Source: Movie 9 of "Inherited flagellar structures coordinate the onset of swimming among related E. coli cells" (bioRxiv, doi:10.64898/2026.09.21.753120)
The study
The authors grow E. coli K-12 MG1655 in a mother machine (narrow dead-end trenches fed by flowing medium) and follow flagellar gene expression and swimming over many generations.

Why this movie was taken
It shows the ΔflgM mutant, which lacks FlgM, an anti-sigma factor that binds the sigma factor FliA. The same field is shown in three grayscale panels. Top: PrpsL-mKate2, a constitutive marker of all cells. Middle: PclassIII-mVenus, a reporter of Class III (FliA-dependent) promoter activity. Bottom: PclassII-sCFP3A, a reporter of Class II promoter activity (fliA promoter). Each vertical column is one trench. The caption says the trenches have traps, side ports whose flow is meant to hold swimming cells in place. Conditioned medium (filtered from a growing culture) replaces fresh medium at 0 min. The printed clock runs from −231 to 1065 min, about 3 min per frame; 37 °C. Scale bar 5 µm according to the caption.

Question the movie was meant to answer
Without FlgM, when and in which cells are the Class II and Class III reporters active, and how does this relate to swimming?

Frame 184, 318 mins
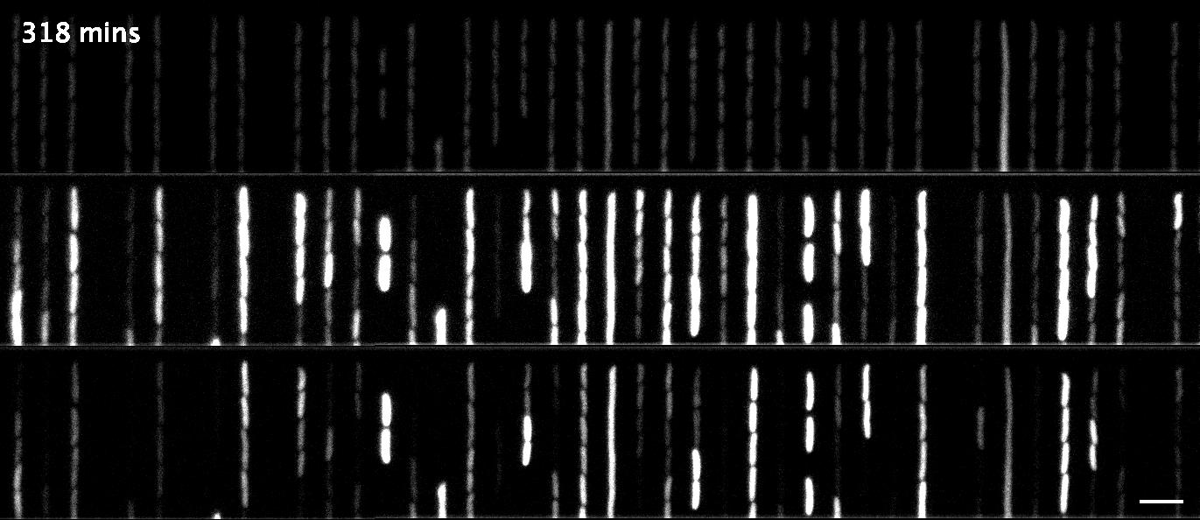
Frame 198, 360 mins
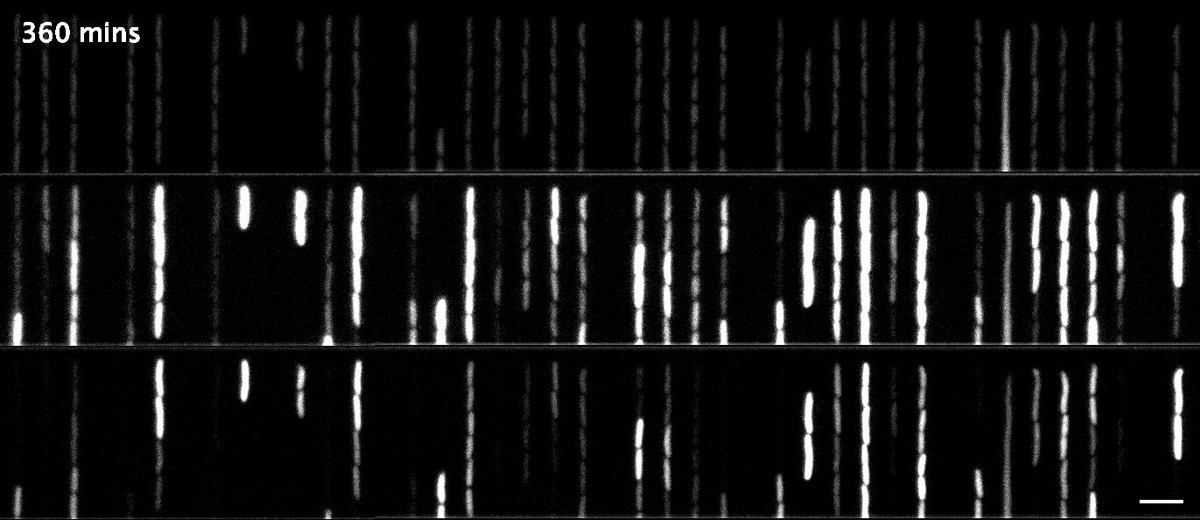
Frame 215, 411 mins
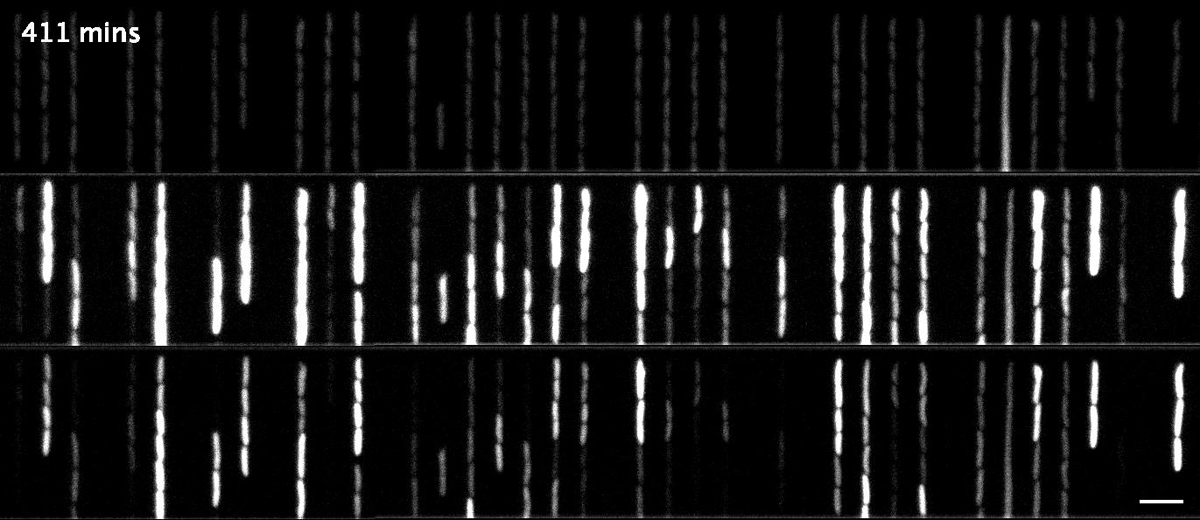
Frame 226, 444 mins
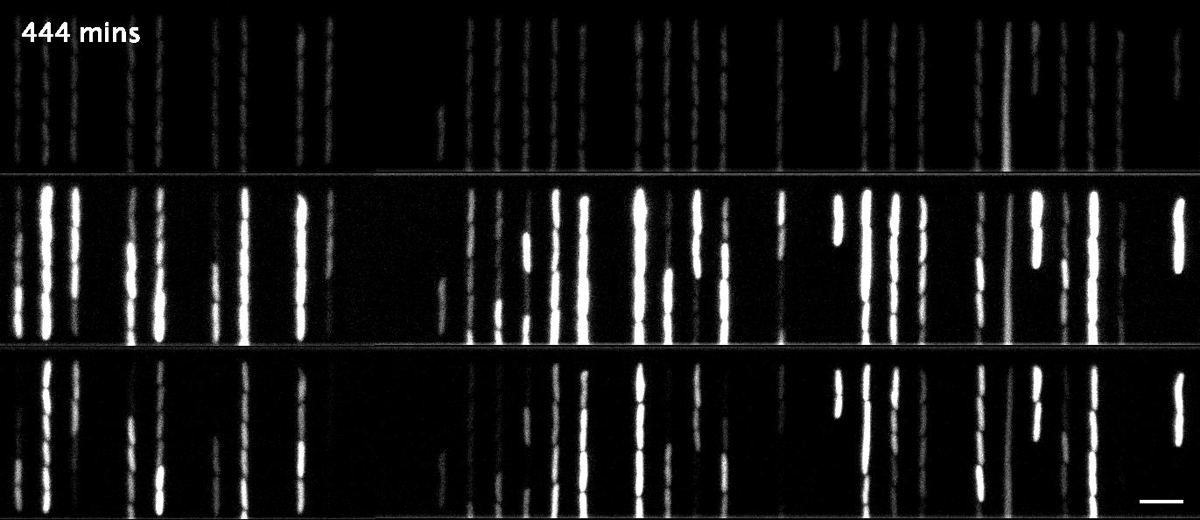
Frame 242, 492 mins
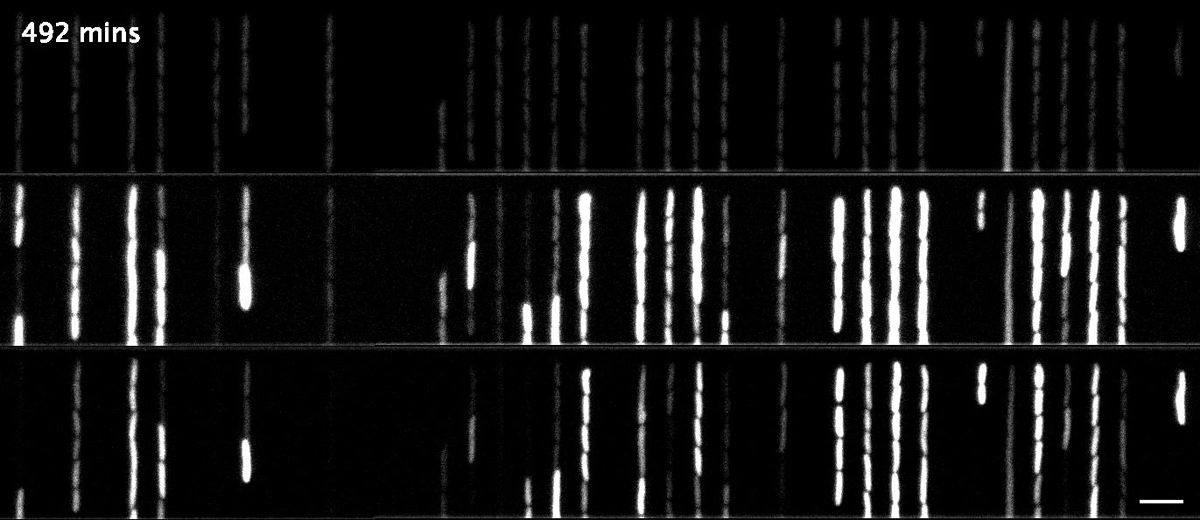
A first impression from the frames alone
Class III signal rises before Class II signal, reversing the cascade order. Seen: in most datable pulses mVenus is clear before sCFP3A strengthens; the notes count 50 of 59, with a lead of about 12 min. Known: fliA is transcribed from a Class II promoter, FliA drives Class III, and FliA can also act on its own operon. Inference: without FlgM, trace FliA may fire Class III first and then boost the fliA promoter, so the Class II reporter partly reads feedback rather than FlhDC. Faster maturation or greater brightness of mVenus could give the same order.

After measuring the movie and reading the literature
Yellow-before-cyan order is mostly a display effect
In bacteria lacking FlgM the yellow reporter becomes visible well before the cyan one, but where both signals can be measured without clipping the lead is only about 1–3 minutes; for the brightest pulses, and for which promoter the yellow panel really shows, the movie cannot decide.

The decisive tests, a colour swap and a Class II reporter without its FliA site, cannot be run from these files, and the brightest pulses clip, so their promoter activity is unmeasurable. Within those limits the reported reversal shrinks to a small lead.

FliA switches on Class III genes; FlgM normally holds it back. In the mutant the first reader saw the yellow panel, labelled Class III, light before the cyan one, labelled Class II, as if the cascade ran backwards.

On display this is real: yellow led by a median 21 min, first in 92% of 61 crossings. But yellow is far brighter and saturates, while cyan sits near black. Yellow alone needs 18 min to climb from 40 to 200 grey levels, leaving a paired difference of 3 min (n=50). In 40 unclipped pulses the lead is 1.9 min at half-rise and nil at the peak. In growth-corrected promoter activity it is 1.0 min (0.6–1.5; 41 trenches). In 46 noise-matched onsets cyan is later in 27, level in 10, earlier in 9.

The lead does not vanish. Its interval excludes zero, 13 of 46 onsets lag by 9–54 min, and cyan is lower while yellow rises than while it falls. The cross-correlation itself failed to recover the known order in wild-type Movie 4, so it carries limited weight; event timing there gave Class III later in 14 of 14. That also means the captioned colours alone do not force yellow first.

Movie 10, the same mutant, has a Class II protein leading Class III by 11 min in intensity and 4 min in rate (38 trenches). This is only a partial test, because yellow leads again.

The small lead has several possible causes, none tested: faster yellow maturation, a more sensitive Class III promoter, the reader's feedback, or swapped labels. Methods pairs the promoters with 'mVenus and sCFP3a, respectively' after naming Class II first, and Fig S10 shows PClassII-mVenus in this mutant. The caption and Movie 4 speak against a swap, and nine of ten S9A pulses matched by eye show no clear trend.

The paper already says both classes activate together without FlgM and that FliA feedback inflates the Class II reporter. Its Fig 4B even shows Class III slightly ahead at mid-rise, by eye. Published work finds FliA degraded by Lon unless bound by FlgM, which makes near-synchrony expected (inference).

Seen: a long display lead and a short unclipped one. Untested: its cause. What would settle it is raw images with strain records and a colour swap.

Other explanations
Rivals overlap, so probabilities do not sum to one.

1. Movie 9 panel labels reversed (mVenus = Class II), the residual lead being the normal order: about 35%. Not tested: needs strain records.
FOR: Methods couples the promoters to 'mVenus and sCFP3a, respectively' after Class II then Class III; S10 plots PClassII-mVenus in ΔflgM; the other ΔflgM movie uses Class III-sCFP3A; S9C has about 1,220 Class II and 930 Class III pulses, and the movie 168 mVenus and 117 CFP pulses at prominence 20.
AGAINST: explicit caption; Movie 4 panels behave as captioned, 14 of 14; pulse counts depend on the threshold; 'respectively' may be loose; of ten S9A pulses matched by eye only one (near 730 min) is strong in Class II and weak in Class III, the other nine show no clear trend.

2. First reader's model, trace FliA firing Class III first and then its own promoter: about 15%.
FOR: printed labels; non-zero lead; cyan rises more than proportionally with yellow; the loop is in the paper; Fig 4B mid-rise (below).
AGAINST: lead near 1 min in promoter activity; Movie 10 order; 7 of 98 strong yellow pulses with CFP ≤7 show no visible feedback, though the black level could hide a weak one.

3. A Class III promoter more sensitive to FliA, or saturating: about 25%. Fits the early rise; untested because yellow clips.

4. Maturation alone: could give up to about one frame (established knowledge), not 12–21 min.

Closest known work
Nearest opened: the source preprint: same strain and reporters; reports joint activation and the fliA feedback. Left over here: the size of the small residual lead and the possible label conflict.
PMC4295839 (opened, passages only): same FliA–FlgM module in E. coli, FliA degraded by Lon unless bound to FlgM; bulk time series with tar, not single-cell Class II/III order in ΔflgM.
PMC4183435 (not opened, abstract opening): FlhDC and FliA regulons; no single-cell timing seen in the abstract.
PMC7549644 (not opened, abstract opening): sRNAs lowering FlgM promote Class III; no single-cell timing seen in the abstract.
PMC7002133 was tried and is not in the open collection. Three searches gave no report of Class III before Class II in ΔflgM; single-cell flagellar pulse papers outside the collection were not checked.

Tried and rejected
Promoter-activity cross-correlation as a test of order was not validated: in Movie 4 it missed the known wild-type order (about −0.6 frame, r 0.27–0.32, 16 segments), where few Class III pulses exist. Event timing found that order, and the pulse half-rise measure in Movie 9 gives a similarly small lead.
Intensity against promoter activity: CFP intensity lags mVenus activity by 11.7 min, mVenus intensity lags CFP activity by 6.0 min (sign: the activity comes first in both); neither is zero, so it does not say which reporter is upstream.
Half-rise in saturated pulses: biased by clipping.
Matching S9A exits to movie trenches: not carried through.
Checks gave no result; a check gave only Movie 4 trench positions.

